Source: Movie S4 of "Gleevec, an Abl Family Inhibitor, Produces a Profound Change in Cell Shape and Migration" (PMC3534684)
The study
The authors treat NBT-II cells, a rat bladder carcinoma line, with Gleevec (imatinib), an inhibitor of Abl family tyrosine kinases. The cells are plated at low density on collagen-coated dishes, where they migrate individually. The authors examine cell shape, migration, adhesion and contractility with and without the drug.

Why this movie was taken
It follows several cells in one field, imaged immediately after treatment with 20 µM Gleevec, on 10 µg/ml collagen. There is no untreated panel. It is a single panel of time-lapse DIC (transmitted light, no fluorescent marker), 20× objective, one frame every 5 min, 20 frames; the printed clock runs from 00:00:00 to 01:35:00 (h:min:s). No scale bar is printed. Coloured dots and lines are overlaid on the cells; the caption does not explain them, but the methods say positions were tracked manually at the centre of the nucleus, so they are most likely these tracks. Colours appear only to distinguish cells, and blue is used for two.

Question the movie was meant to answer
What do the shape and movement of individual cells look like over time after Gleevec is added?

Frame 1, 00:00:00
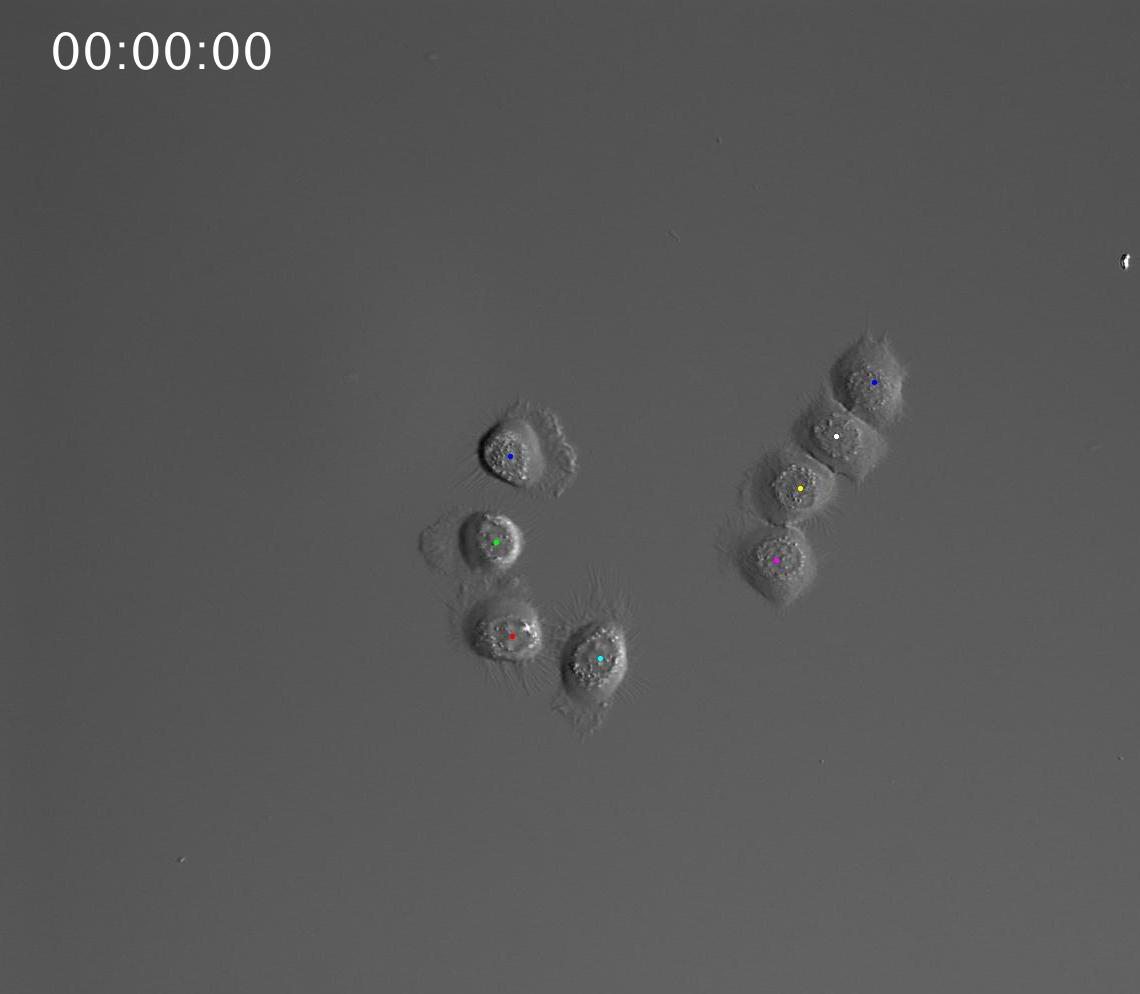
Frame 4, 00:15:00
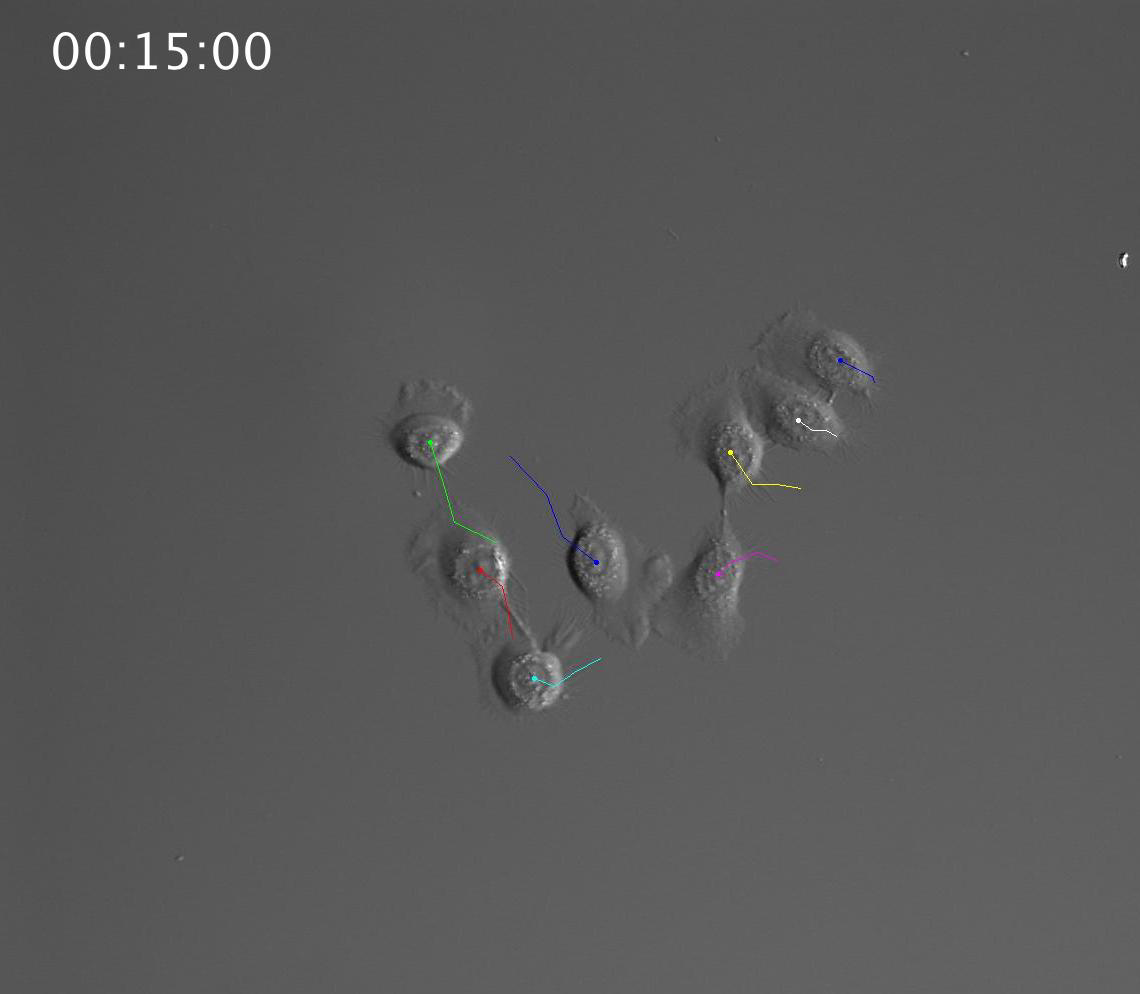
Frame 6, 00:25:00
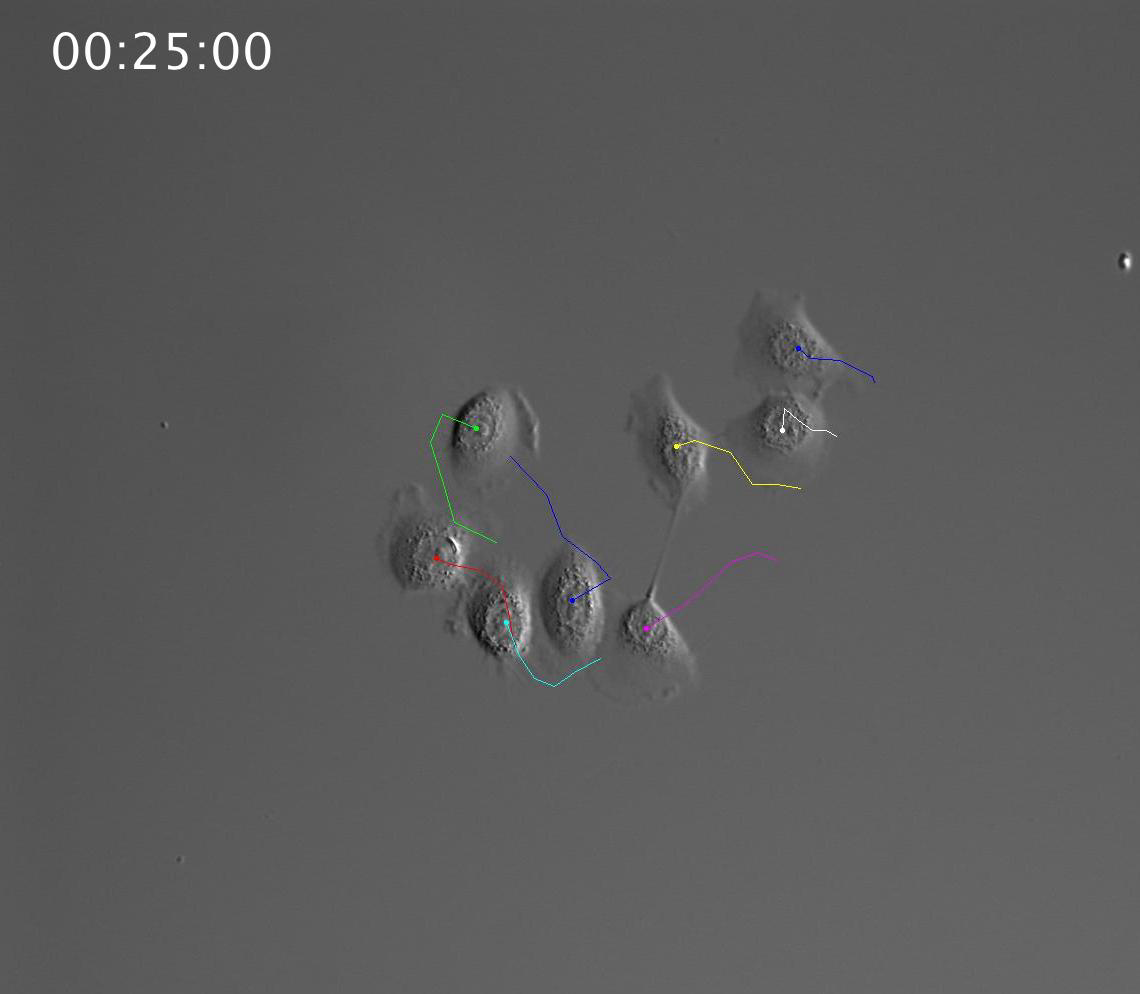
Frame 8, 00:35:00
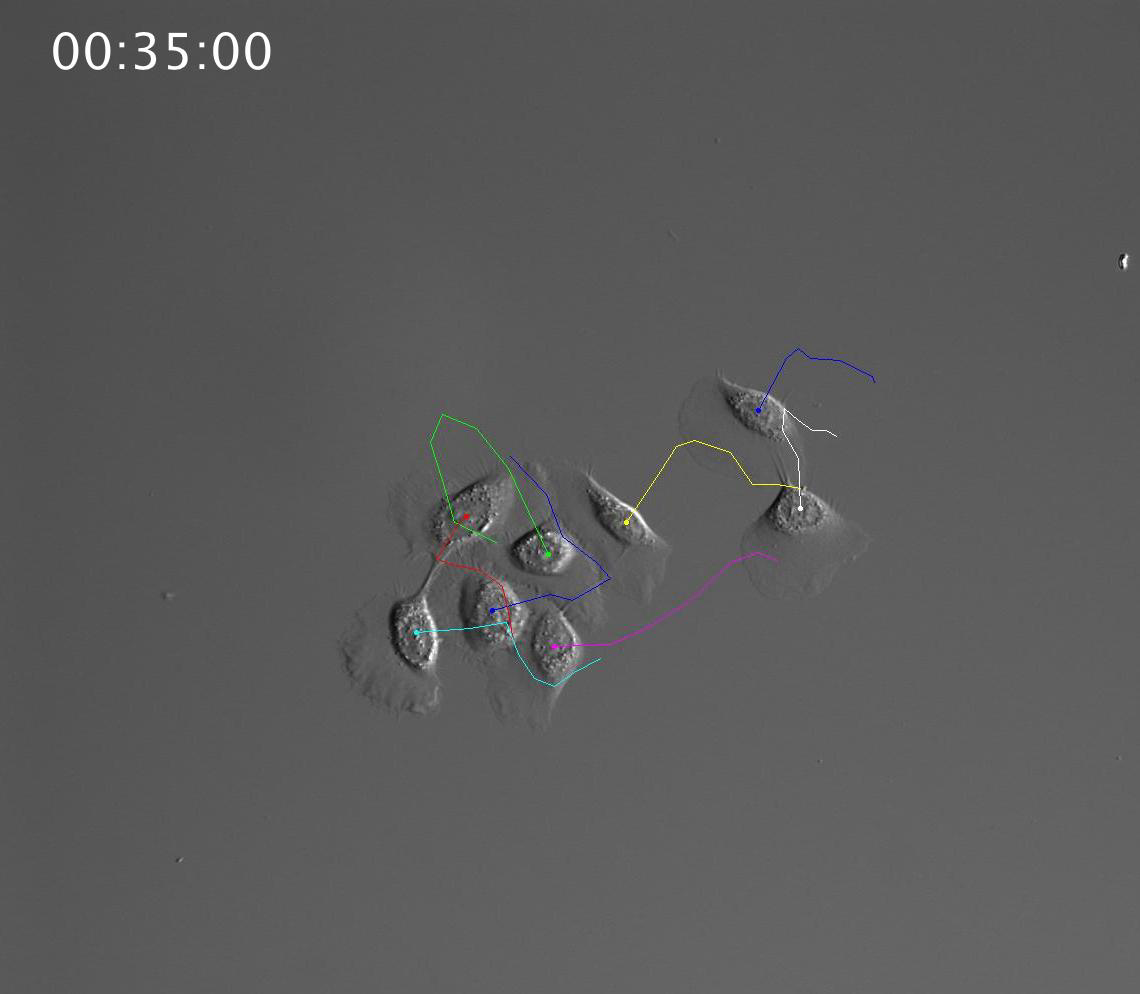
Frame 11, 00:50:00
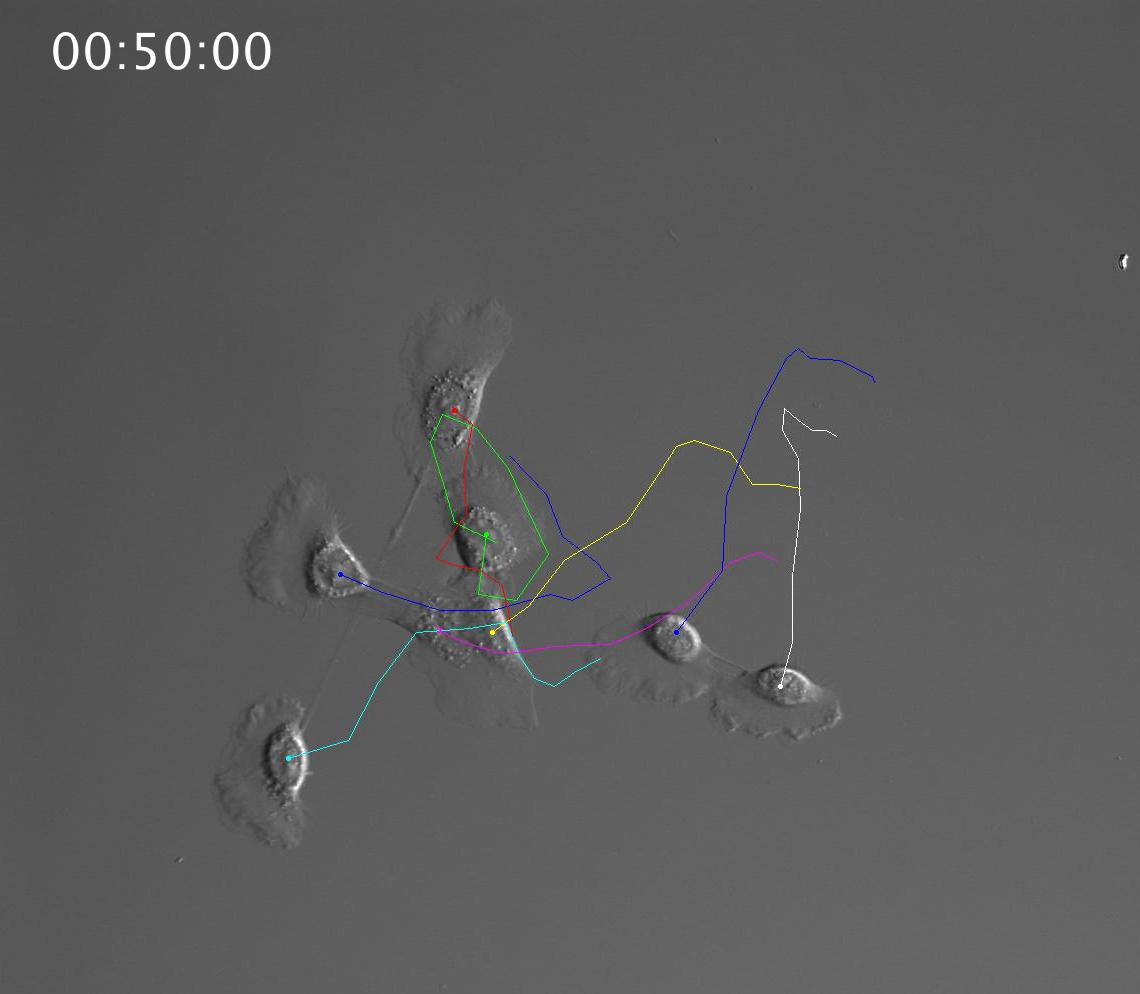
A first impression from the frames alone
One cell keeps turning in the same sense, closing nearly two loops before it straightens out. Seen in frames: the cell heads away from the group, swings round, comes back, crawls into the chain cells, backs out, swings round again and leaves. Read by eye from the track, almost every heading change up to about 75-80 min is clockwise as displayed, adding up to nearly two full turns at roughly 35-40 min per loop. After 80 min the turning reverses. Its front appears to move round the cell edge the same way: at 55-65 min the fan shifts from one side to the next, and the narrow arm at 60 min may be the trailing end of the old fan. The earlier notes treated each turn separately, as contact response or spontaneous. Inference: a front sliding steadily sideways around the edge, or an intrinsic left-right bias in the actin cortex, could produce looping that collisions only appear to cause. This is a single cell, and several others also turn clockwise late on, while the outlying cell and the second-lowest loose-group cell do not keep one sense.

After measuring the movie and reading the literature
One drug-treated cancer cell circles almost twice
In one field of drug-treated bladder cancer cells, one of eight tracked cells turned clockwise for about 70 minutes, making almost two full turns; the others share no handedness, and the cause is untested.

What cannot be tested comes first: there is no comparable untreated film, no isolated looping cell and no fast imaging of this cell, so neither the cause nor any role of the drug can be decided.

What is seen is one cell. Of eight tracks, one, marked green, leaves its group, curves round, returns, pushes into a crowd, backs out, curves round again and departs. Fourteen of its first 15 heading changes are clockwise as displayed; the exception is two degrees. They sum to 679 degrees in about 70 minutes, a turn every 37 minutes, and at 50 minutes the cell is 9 pixels from its start. Zooms support its identity. Random turn signs give so long a run in the best of eight tracks about 6 times in 1000, which is optimistic because the cell was picked after viewing; position noise shortens the run but hardly changes the net turn.

A left-right bias shared by these cells is not supported. Red wound more than a full turn the other way, the other turns split 57 to 51, and successive turns share a sign 50 of 102 times. A front sliding round the edge is only partly visible: the fan drifts clockwise at frames 1-6 and 11-16, but is lost among neighbours at frames 7-10 and lags the turn at frames 12-15.

A mundane contributor is possible. From 55 to 70 minutes a thin strand joins the cell to a neighbour, and 4 of 4 turns bend toward that side; when the strand no longer spans the gap the turn falls to one degree, then reverses. But other linked cells did so in only 17 of 26 steps, and neighbour steering in general is weak. My best account, about 45%, is a free turn, a jam-induced reversal and a swing round a neighbour that happened to share a sense. A self-sustained lopsided state is the main rival, about 35%.

The paper cites this movie for better directional persistence; in the passages and figures I opened it mentions no loops or signed turning. By its ratio the cell scores 0.13 in its first hour, the other tracks 0.54-0.78, though two others fall to 0.25 and 0.32 later. Circular paths are known for keratocytes and their models. So this is a real, undescribed, single-cell event of a known kind. The companion movies last 8-10 minutes and cannot test it.

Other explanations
1. Self-sustained turning state of this one cell, sense random: about 35%. For: improbable run, clockwise fan drift in two stretches, known stable state in keratocyte models (PMC5705165). Against: 0 of the other cells wound this far and pooled turns had no sign memory (50/102); the front cannot be followed at frames 7-10; the fan lags the turn at frames 12-15; turning ends once neighbours are clear. Untested: asymmetry of actin, myosin or adhesion in this cell.
2. Steering by neighbours in general: about 8% as sole cause. For: green turned toward the local centre in 12 of 15 frames. Against: its turn size did not follow bearing (r=-0.29; -0.46 by nearest neighbour); the others show a weak trend (56/93, r=0.27, p=0.014 by centroid within 220 px) that vanishes by nearest neighbour (r=0.04) and at 120 px (r=0.02).
3. Protrusion wave travelling round the edge: about 5%. The narrow arm at 60 min is compatible with a remnant of the old fan. Five-minute frames cannot separate sliding from collapse and regrowth; at 80 min the front splits into two lobes and the anticlockwise-side lobe wins.
4. Left-right cortical bias shared by the line: under 2%. Red winds the other way, pooled signs balance (57/51), S2 swings anticlockwise; image orientation unverified.
5. Tracking or identity error: under 3%; loop followed in the images, net turn survives jitter.

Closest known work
Nearest, PMC5705165 (passages opened): models of keratocyte-like cells move straight or lock into circular paths, citing that keratocytes often switch from straight to circular. Same: fan-shaped cell, sustained same-sense turning. What is left as new: only one instance in an Abl-inhibited mammalian carcinoma cell, crowded by neighbours.
PMC3086868 (passages opened): keratocytes on strongly adhesive ground show travelling protrusion waves, 100-400 s periods. Differs: much faster than 37 min; no looping in the passages read.
PMC12387757 (passages opened): isolated Caco-2 carcinoma cells, nuclei always rotate clockwise, about 50 deg/h. Differs: stationary cells, internal rotation, shared handedness, absent here.
PMC6396918 (abstract only): keratocyte pairs turn before touching. Differs: avoidance through a soft substrate.
PMC10259515, PMC9943890 (abstracts only): rotation of zebrafish hair cell pairs and T84 colonies.
Searches for NBT-II circling and imatinib with turning gave nothing closer; the search covers titles and abstracts of open papers only.

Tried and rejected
Shared handedness: rejected. General neighbour steering: weak and dependent on definition and radius. Strand-linked steering as a rule: 17 of 26 steps in other linked cells, near chance. Green circling red in the first loop: bearing sweeps about 208 deg (-120 to 88, frames 2-9), but red itself moves, so this partly restates the loop. Automatic fan outlines at frames 7-10: unusable. Dot-finder errors at white frame 11, magenta frame 18 and red frame 20 were corrected by hand before testing; white frames 9-10 are approximate.

